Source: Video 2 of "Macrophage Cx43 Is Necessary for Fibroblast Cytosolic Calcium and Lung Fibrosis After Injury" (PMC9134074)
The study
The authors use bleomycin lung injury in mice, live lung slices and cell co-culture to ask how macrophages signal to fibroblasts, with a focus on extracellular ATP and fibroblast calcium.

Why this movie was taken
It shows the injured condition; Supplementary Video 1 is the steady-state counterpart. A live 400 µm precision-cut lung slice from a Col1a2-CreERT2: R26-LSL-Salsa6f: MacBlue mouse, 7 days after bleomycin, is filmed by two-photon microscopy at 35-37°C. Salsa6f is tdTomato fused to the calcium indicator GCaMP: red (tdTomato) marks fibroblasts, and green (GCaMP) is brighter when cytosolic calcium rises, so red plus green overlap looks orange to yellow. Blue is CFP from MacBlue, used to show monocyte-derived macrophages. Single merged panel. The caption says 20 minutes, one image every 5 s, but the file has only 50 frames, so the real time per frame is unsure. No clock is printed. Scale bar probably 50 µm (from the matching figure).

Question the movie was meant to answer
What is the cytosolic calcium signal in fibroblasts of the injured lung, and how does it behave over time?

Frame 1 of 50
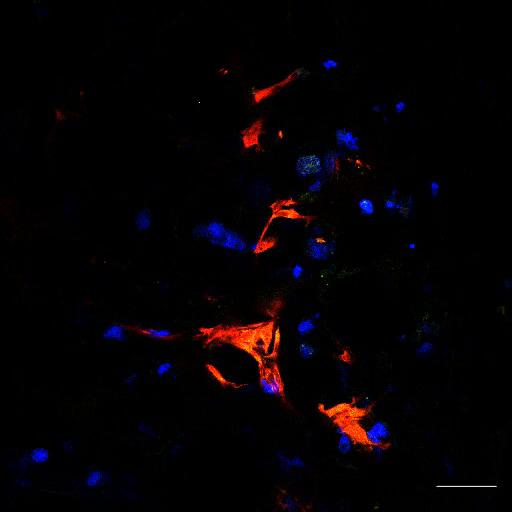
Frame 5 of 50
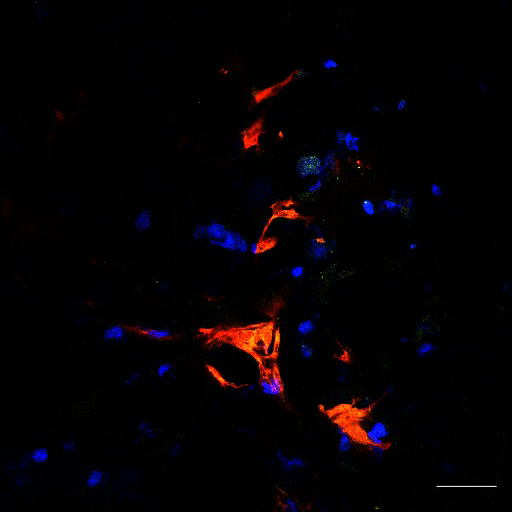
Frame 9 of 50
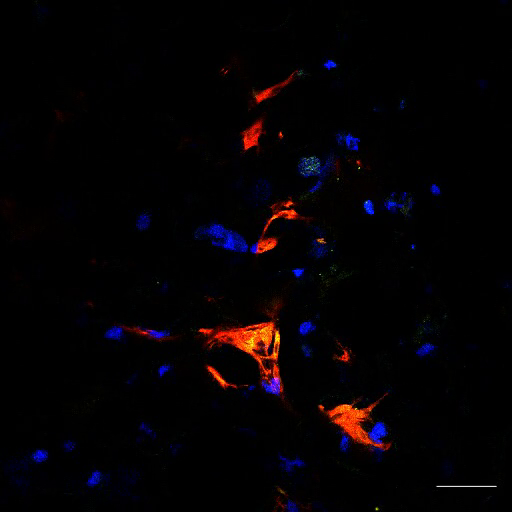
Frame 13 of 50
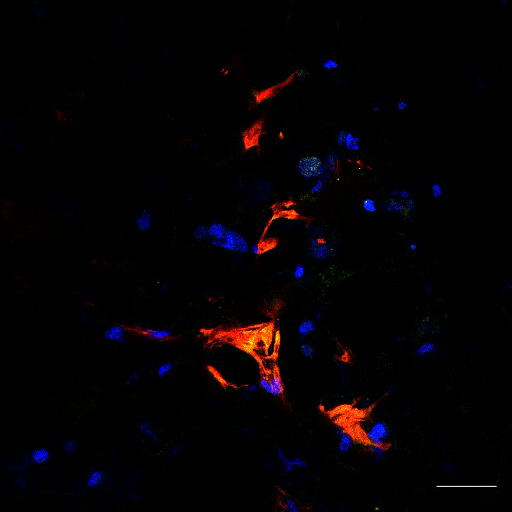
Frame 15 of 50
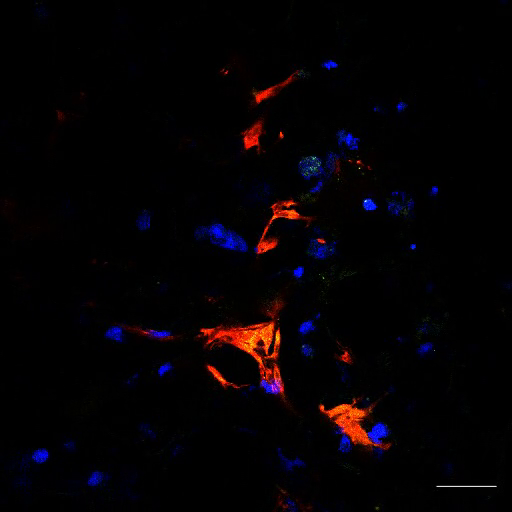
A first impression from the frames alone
A tiny tdTomato-positive compartment cycles its GCaMP irregularly while the labelled fibroblasts around it do not. Seen: GCaMP dips at frame 8, falls at 10, jumps at 17, swings through 23-38, pauses until 43, jumps about threefold at 44 and then declines over several frames, with tdTomato much steadier. Neither the large fibroblasts nor the nearby arched cell share this rhythm. Known: IP3-driven store release can be irregular, and GCaMP is pH-sensitive. Inference: either a fine fibroblast process runs an autonomous calcium microdomain where it meets a macrophage, or the macrophage holds engulfed reporter whose GCaMP is modulated by compartment pH or ions. The second would mean that some apparent fibroblast calcium is really macrophage phagosome physiology. A long low pause before the largest jump suggests refilling and a threshold, but it is one event.

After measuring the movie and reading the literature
Fibroblast piece beside macrophage flickers its calcium alone
In one slice of injured mouse lung, one small fibroblast-labelled profile beside a macrophage showed eight abrupt calcium-reporter rises that the large labelled fibroblasts nearby did not share; this is probably ordinary signalling in part of a living cell, but its identity and cause are untested.

The decisive tests, a z-stack and a membrane or pH marker, do not exist here, so the origin of this signal stays inferred. What follows concerns one fragment in one slice.

In this injured lung slice the large labelled fibroblasts hold a fairly steady signal. One small red profile, about 7 by 5 µm at the edge of a rounded CFP-positive macrophage, does not. Its GCaMP rises abruptly eight times, and in 8 of 8 its tdTomato changes by less than 15%. Its green/red ratio varies by about 46%, against at most 23% in shape-matched patches of fibroblast. Of 18 labelled objects, one other, a dim thin strand, has such rises, but its red explains 59% of its green. The fragment is therefore the clearest case, not proven unique. The first reader's description holds, except that the last jump is not clearly the largest.

The simple artefacts fail as main causes. A lobe that really fades with focus shows red and green falling together (r=0.88); in the fragment red explains 15% of green. Against this, red compactness correlates with the ratio (r=0.50), and all shape and brightness measures together explain 35%. Focus or colour leakage may contribute. Both halves switch together; four larger labelled regions and the macrophage body do not follow.

The low state returns to the ratio of ordinary labelled tissue, and steps go both ways within one frame. I infer cytosol of a living cell, most likely a fibroblast or pericyte-like process or edge lying mainly out of plane. An acidic phagosome fits poorly, but no pH marker tests it. An intact severed piece remains possible. Neither a microdomain nor a macrophage cause is shown. The refilling idea rests on one event, and a nearly equal rise at frame 32 follows a short pause.

The steady-state movie has no equivalent, but it is short, dim and sparse.

Figure 1B, the only figure of this experiment, plots slice averages and crops the fragment out. One published injured trace matches this movie's mean green (differences r=0.71, largest shifted null 0.28), implying about 6.8 s per frame. On that inferred clock brief events last under about 14 s and the final decay is about 48 s. The fragment contributes nothing detectable to that trace.

The nearest known result is irregular local calcium in brain pericyte processes; spontaneous myofibroblast oscillations and local Salsa6f events are also known. What is left as new is a single lung case beside a macrophage.

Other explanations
(1) Engulfed reporter in a macrophage compartment, GCaMP modulated by pH or ions: about 10%. For: overlaps a CFP+ cell, compact, isolated. Against: repeated rises and falls within single frames to a fibroblast-like floor; an acidic, calcium-rich lumen would be expected to quench or saturate GCaMP (general knowledge, untested here).
(2) A severed or freshly engulfed but still intact fibroblast piece with its own calcium handling: about 13%. For: isolated, changes shape, prong from about frame 36. Against: no membrane or z data.
(3) Focus, drift or motion as the main cause: about 6%. For: compactness r=0.50, change r=0.47; all tested shape and intensity measures explain 35% of green. Against: a lobe that truly fades shows red 65-238 and red-green r=0.88; here red CV is 0.14, 8 of 8 onsets have steady red, and the 2 px field shift near frame 38 is not at the big jumps. Colour leakage could itself make red look sharper when green is high (inference).
(4) Noise, compression or display scaling: about 3%; matched controls reach at most half its CV.
(5) Macrophage's own calcium or autofluorescence: about 3%; no GCaMP there by design, and body green does not follow.
Refilling and threshold: not supported; one long pause before one jump, and frame 32 is nearly as large after a two-frame pause.

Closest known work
Nearest: PMC8294852 (opened). Brain capillary pericytes have irregular, frequent, asynchronous calcium signals in microdomains along processes. Same: irregular local signals in a mesenchymal-type cell. Differs: brain, identified cells, no macrophage. Left as new: one such profile in an injured lung slice, beside a macrophage, with connection and cause unknown.
PMC3653915 (opened): cultured myofibroblasts oscillate spontaneously, distribution maxima 65-84 s. Differs: whole cells, culture, regular.
PMC5747524 (opened): Salsa6f paper; local 'sparkles' of about 2 µm2 lasting one or two frames at 5 s in T cells. Differs: cell type, size.
PMC9184625 (opened): macrophage calcium oscillations about every 49 s and periphagosomal calcium; GCaMP is in the macrophage, not the cargo.
PMC13206805 (opened): macrophage transients at wounds; reporter in macrophages.
PMC7721441 (opened): astrocyte microdomain transients at tracheae.
PMC10164186: abstract only, brain pericyte calcium.
My 10 searches found no report of lung-slice fibroblast process transients at a macrophage.

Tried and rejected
Focus and drift as main cause: registration, red, area, compactness, and a fading lobe as positive control; rejected as main cause, but compactness correlates 0.50 and is not fully explained. Noise: tiling and shape-matched patches. Colour leakage as main cause: red alone explains 15% of green. Synchrony with four larger labelled regions, ring and CFP body. Visible bridge to the arched cell: not found. Uniqueness: rejected, since the strand at (491,282) also has onsets, 3 of 5 with steady red; but it is dim, 13 px, and red explains 59% of its green, so it is neither a clean replicate nor excluded. Fragment driving the published trace: no. One plotting script failed and was corrected.

